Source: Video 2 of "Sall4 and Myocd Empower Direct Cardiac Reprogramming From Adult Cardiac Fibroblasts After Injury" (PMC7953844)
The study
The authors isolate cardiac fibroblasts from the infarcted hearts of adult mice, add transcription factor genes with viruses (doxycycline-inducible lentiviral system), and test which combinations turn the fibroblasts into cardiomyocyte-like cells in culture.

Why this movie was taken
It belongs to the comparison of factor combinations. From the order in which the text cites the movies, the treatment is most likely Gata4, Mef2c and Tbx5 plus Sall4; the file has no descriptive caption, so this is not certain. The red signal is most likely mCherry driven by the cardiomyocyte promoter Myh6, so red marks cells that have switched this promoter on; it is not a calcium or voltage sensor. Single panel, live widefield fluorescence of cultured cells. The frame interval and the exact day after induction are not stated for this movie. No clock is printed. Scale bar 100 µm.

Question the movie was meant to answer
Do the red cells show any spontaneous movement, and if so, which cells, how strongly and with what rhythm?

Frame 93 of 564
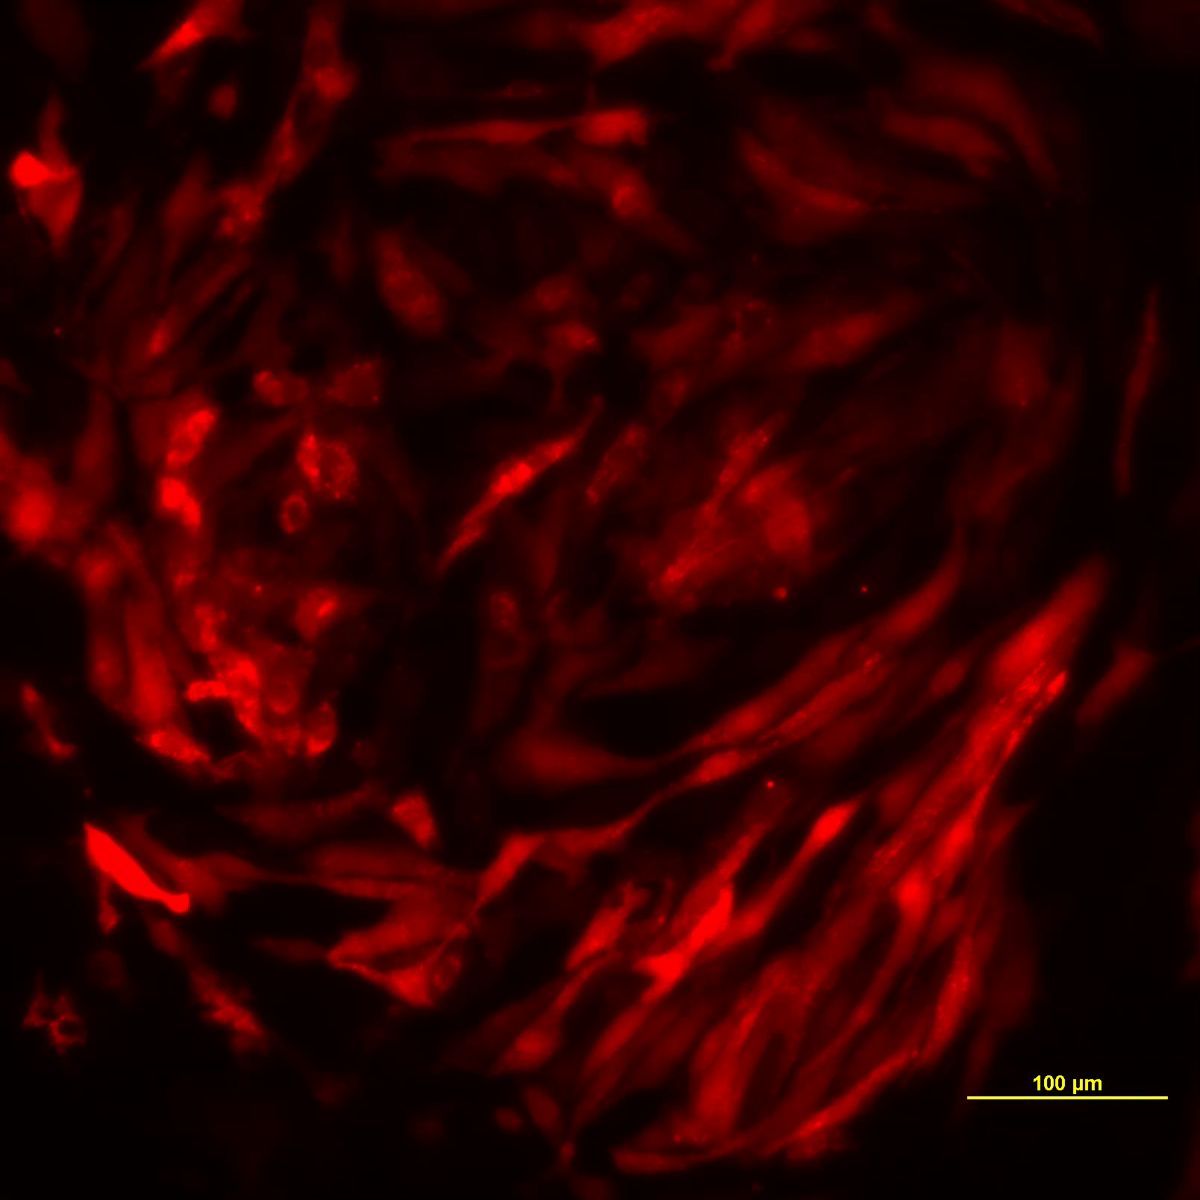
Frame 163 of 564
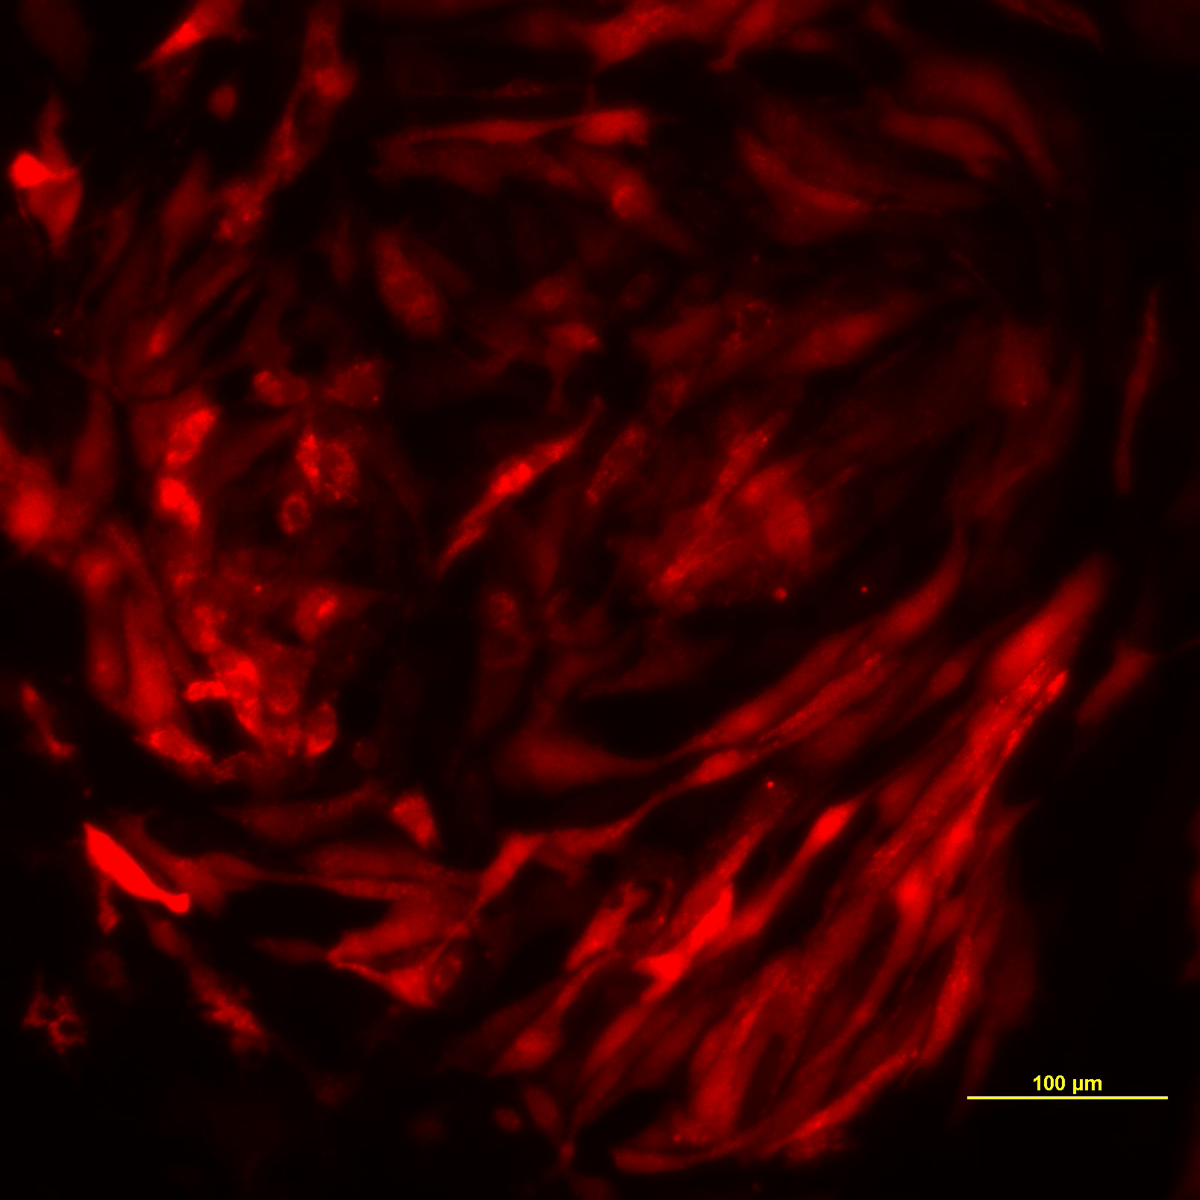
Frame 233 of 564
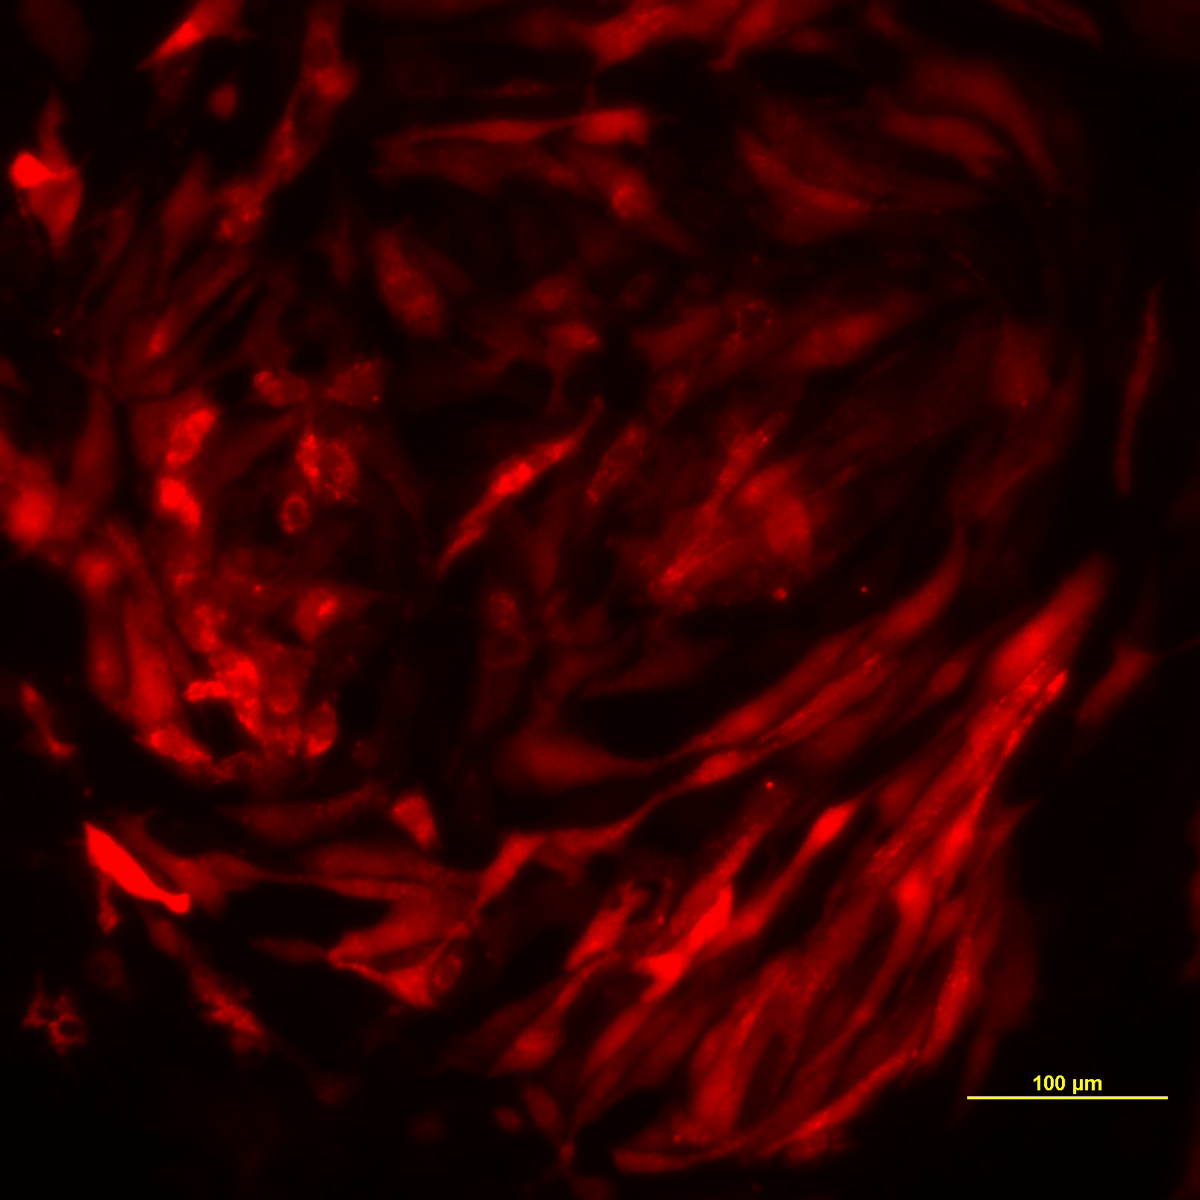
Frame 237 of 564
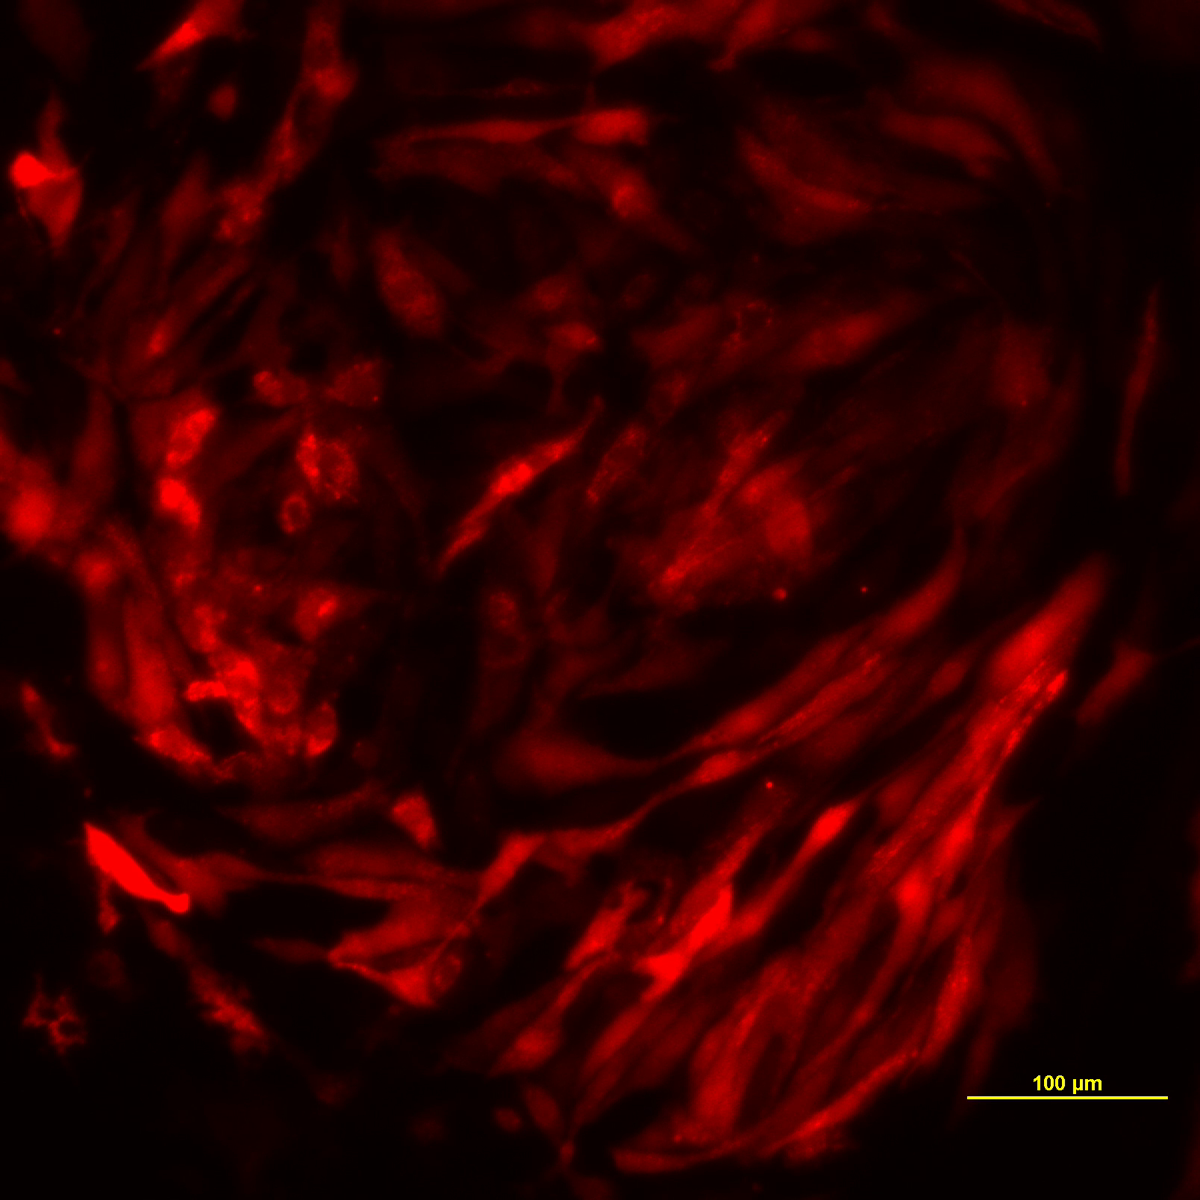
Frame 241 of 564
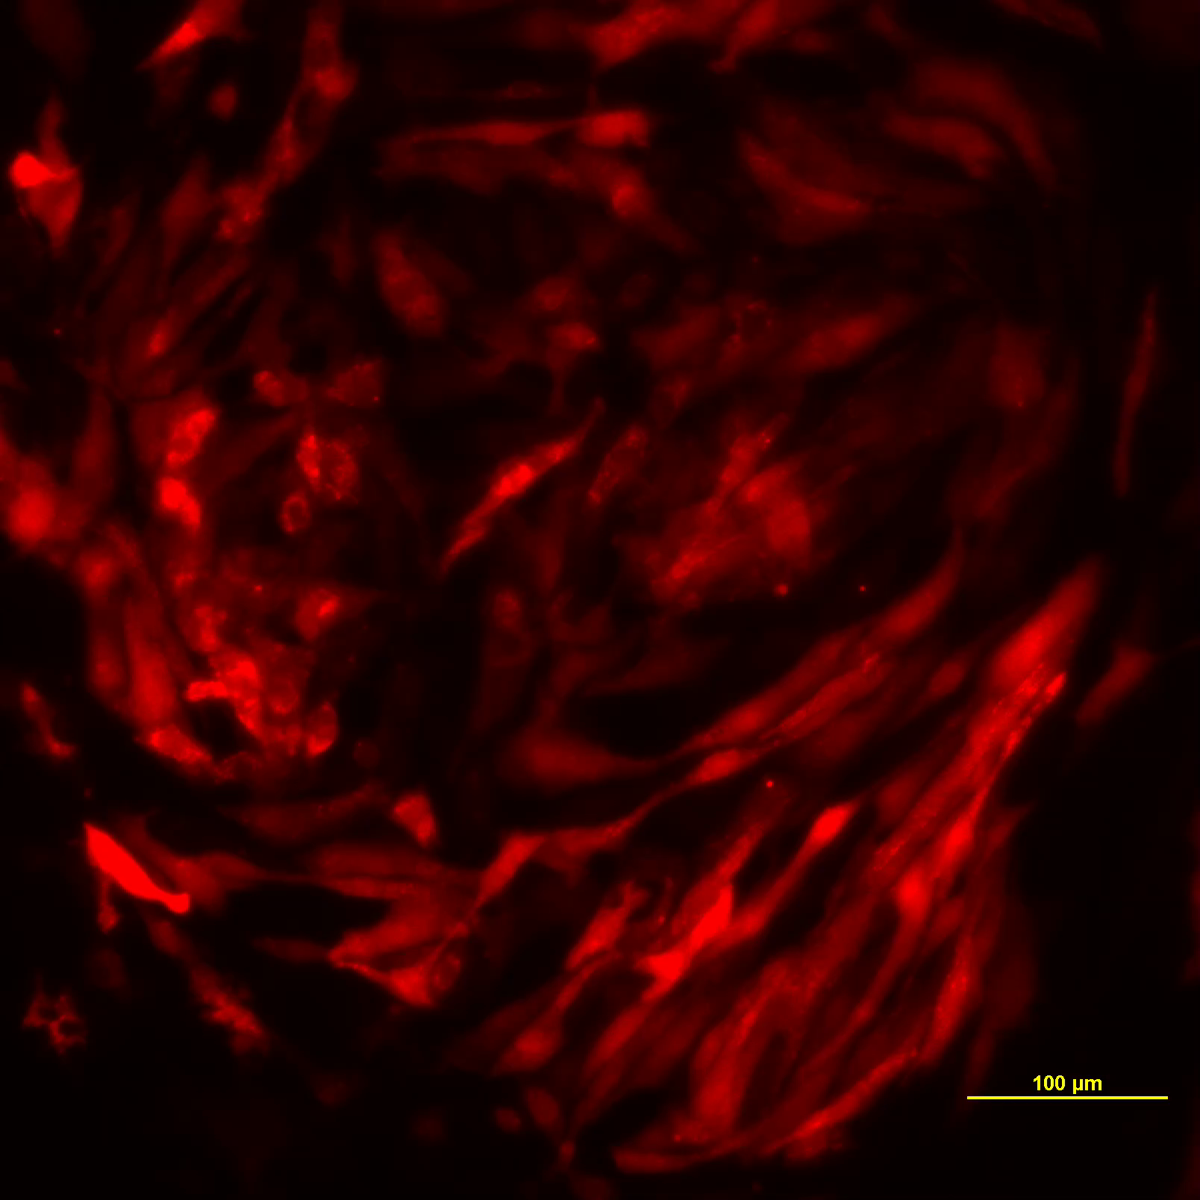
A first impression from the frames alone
The centre contracts with or after the top cell only when it has rested long enough. Measured in the notes: the long top cell pulls at frames 93, 241, 380 and 490. The pulls at 93 and 490 came about 28 and 101 frames after a central contraction began, and no central pull followed promptly. The pulls at 241 and 380 came 176 and 139 frames after, and the centre contracted in the same picture or the next. The shortest central interval (148 frames) is the one preceded by a top-cell pull. Inference: the top cell may trigger the centre only once the centre has recovered, so the coupling would be conditional on recovery rather than simply loose. Established knowledge: excitable cells are refractory after a beat and are captured more easily late in the cycle. With four events, chance is a real alternative, and top-edge cells also moved at frame 223, two pictures before a central pull.

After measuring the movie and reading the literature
Loosely coupled beating patches; "rest needed" not shown
In one patch of fibroblasts turned into heart-like cells, groups of cells beat at a similar slow rhythm and often close together in time, but the pattern read as "the centre answers the top cell only when rested" follows almost automatically from the centre's own steady rhythm.

The mechanism proposed, that the top cell fires the centre only when the centre has recovered, is untested: nothing was paced, ablated or blocked, and the one available test, earlier central beats after a top lead, is negative but weak.

The movement itself is real. Several groups of cells twitch: a lower-right bundle, a centre with its upper-right neighbours, a left cluster, an upper-left/top-edge group, and one long cell along the top. Displacement tracking confirms the first reader's times: top cell at 93, 241, 380 and 490; centre at 65, 241, 389 and 545. Each true picture is repeated about nine times, so order is known to about one picture.

The centre is a fairly regular beater: six intervals from two movies average 159 frames, SD 11. An early top pull must then be followed by a long wait and a late one by a short wait. Random top pulls gave the same perfect split in about nine of ten mixed cases. The short 148-frame interval also occurs without a top pull in Video_1, and top-led intervals match the rest (157 and 160); counting frame 241 as led makes them longer.

The top cell does not consistently lead. At 93 it comes late in a spread that began in the bottom bundle; at 241 it moves with the centre after the bottom has begun; over both movies four of eight central beats had no top pull with or just before them. Of three unanswered pulls, two fall just after the centre had beaten, so only 490 is informative. By then the centre had been still for over 70 frames after a contraction of 20-28, which argues against ordinary refractoriness (inference).

Video_1 is the same field in phase contrast (motion maps correlate at 0.81), so it repeats the test in time but not in another culture. Together, four of seven top pulls fall with or one picture before a central onset, more than random placement gives (P 0.002-0.016 by window, post hoc). The main movie alone gives two of four, P 0.04-0.12. Some coupling or shared drive is therefore likely in this field; its direction and nature are not known.

The paper reports only many beating cells with GMT plus Sall4; Figures 1, 2, 3, 6, 7 and six supplement pages show no beating trace. Intermittent synchrony (PMC3123623), shifting initiation (PMC4452796) and phase-dependent response (PMC12900431) are known in other heart-cell cultures. This is a real observation with an untested mechanism: ordinary, weakly coupled, multi-site beating.

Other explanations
1. Top cell triggers a recovered centre (first reader). For: 3 of 7 pulls lead the centre by one picture (V2 380->389; V1 214->223, 519->529), and at 490 motion stays local. Against: no shortening; same-picture onset at 241 with the bottom first; 4 of 8 central beats lack a top pull; the split is arithmetical. Of 3 failures, 2 (28 frames, one per movie) fall at the end of the spread that had just included the centre, leaving 1 informative failure (101 frames). A central contraction lasts about 20-28 frames, so the centre had been still for over 70 frames by then; ordinary refractoriness is unlikely (inference from established physiology), slow recovery or a low pacemaker phase is possible. About 15%.
2. Intermittent block between top and centre unrelated to rest: fits the one failure equally well. About 30%.
3. Common driver reaching both. For: upper-left/top-edge cells move before the centre by 27-28 frames at V1 196 and 501 and V2 214. Against: their beats at V1 316 and V2 481 were followed by a central beat only 55 and 64 frames later, and at V1 66 and V2 91 they followed the centre. These again split by elapsed time (92-93 versus 130-149), with the same arithmetical flaw. About 25%.
4. Independent oscillators and chance: possible in the main movie alone, unlikely over both. About 15%.
5. Passive dragging: against at 380 and 490, where the top moves strongly while the centre is still; possible in part at 93.
6. Codec artefact: rejected for the motion; it limits order to one picture.
Percentages overlap.

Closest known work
Nearest opened: PMC3123623 (passages): cardiomyocyte networks joined by fibroblasts synchronise, then sometimes lose and regain synchrony, with delay growing per fibroblast. Same: intermittent synchrony between beating groups. Differs: primary cells, electrical recording, defined networks.
PMC12900431 (opened, passages): phase response of spontaneously beating hiPSC-CM spheroids and modulated parasystole with refractory period. Same: effect of an input depends on phase. Differs: controlled stimuli; here no reset is measured.
PMC4452796 (opened, passages): neonatal rat monolayers with shifting initiation sites. Same: changing origin of beats. Differs: calcium imaging, primary cells.
PMC517946 and PMC5684290: abstracts only.
Left as new: only that patches of reprogrammed fibroblasts in one field show this kind of loose timing. Six searches found no paper on it in iCMs; that is a limited search.

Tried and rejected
Codec jumps as cause of motion (rejected). A central beat just before frame 1 (rejected: projection on the central pattern 0.0 at frame 8). Shortening after a top lead (not found: 157 versus 160; +10 if 241 counts as led; weak test). Elapsed-time split as a test of recovery (rejected: 88-93% of mixed random cases show it). Upper-left/top-edge cells as a consistent driver (3 of 7 events precede the centre by 27-28 frames; undecided). Video_6 and Videos 3-5: no corresponding cell pair.

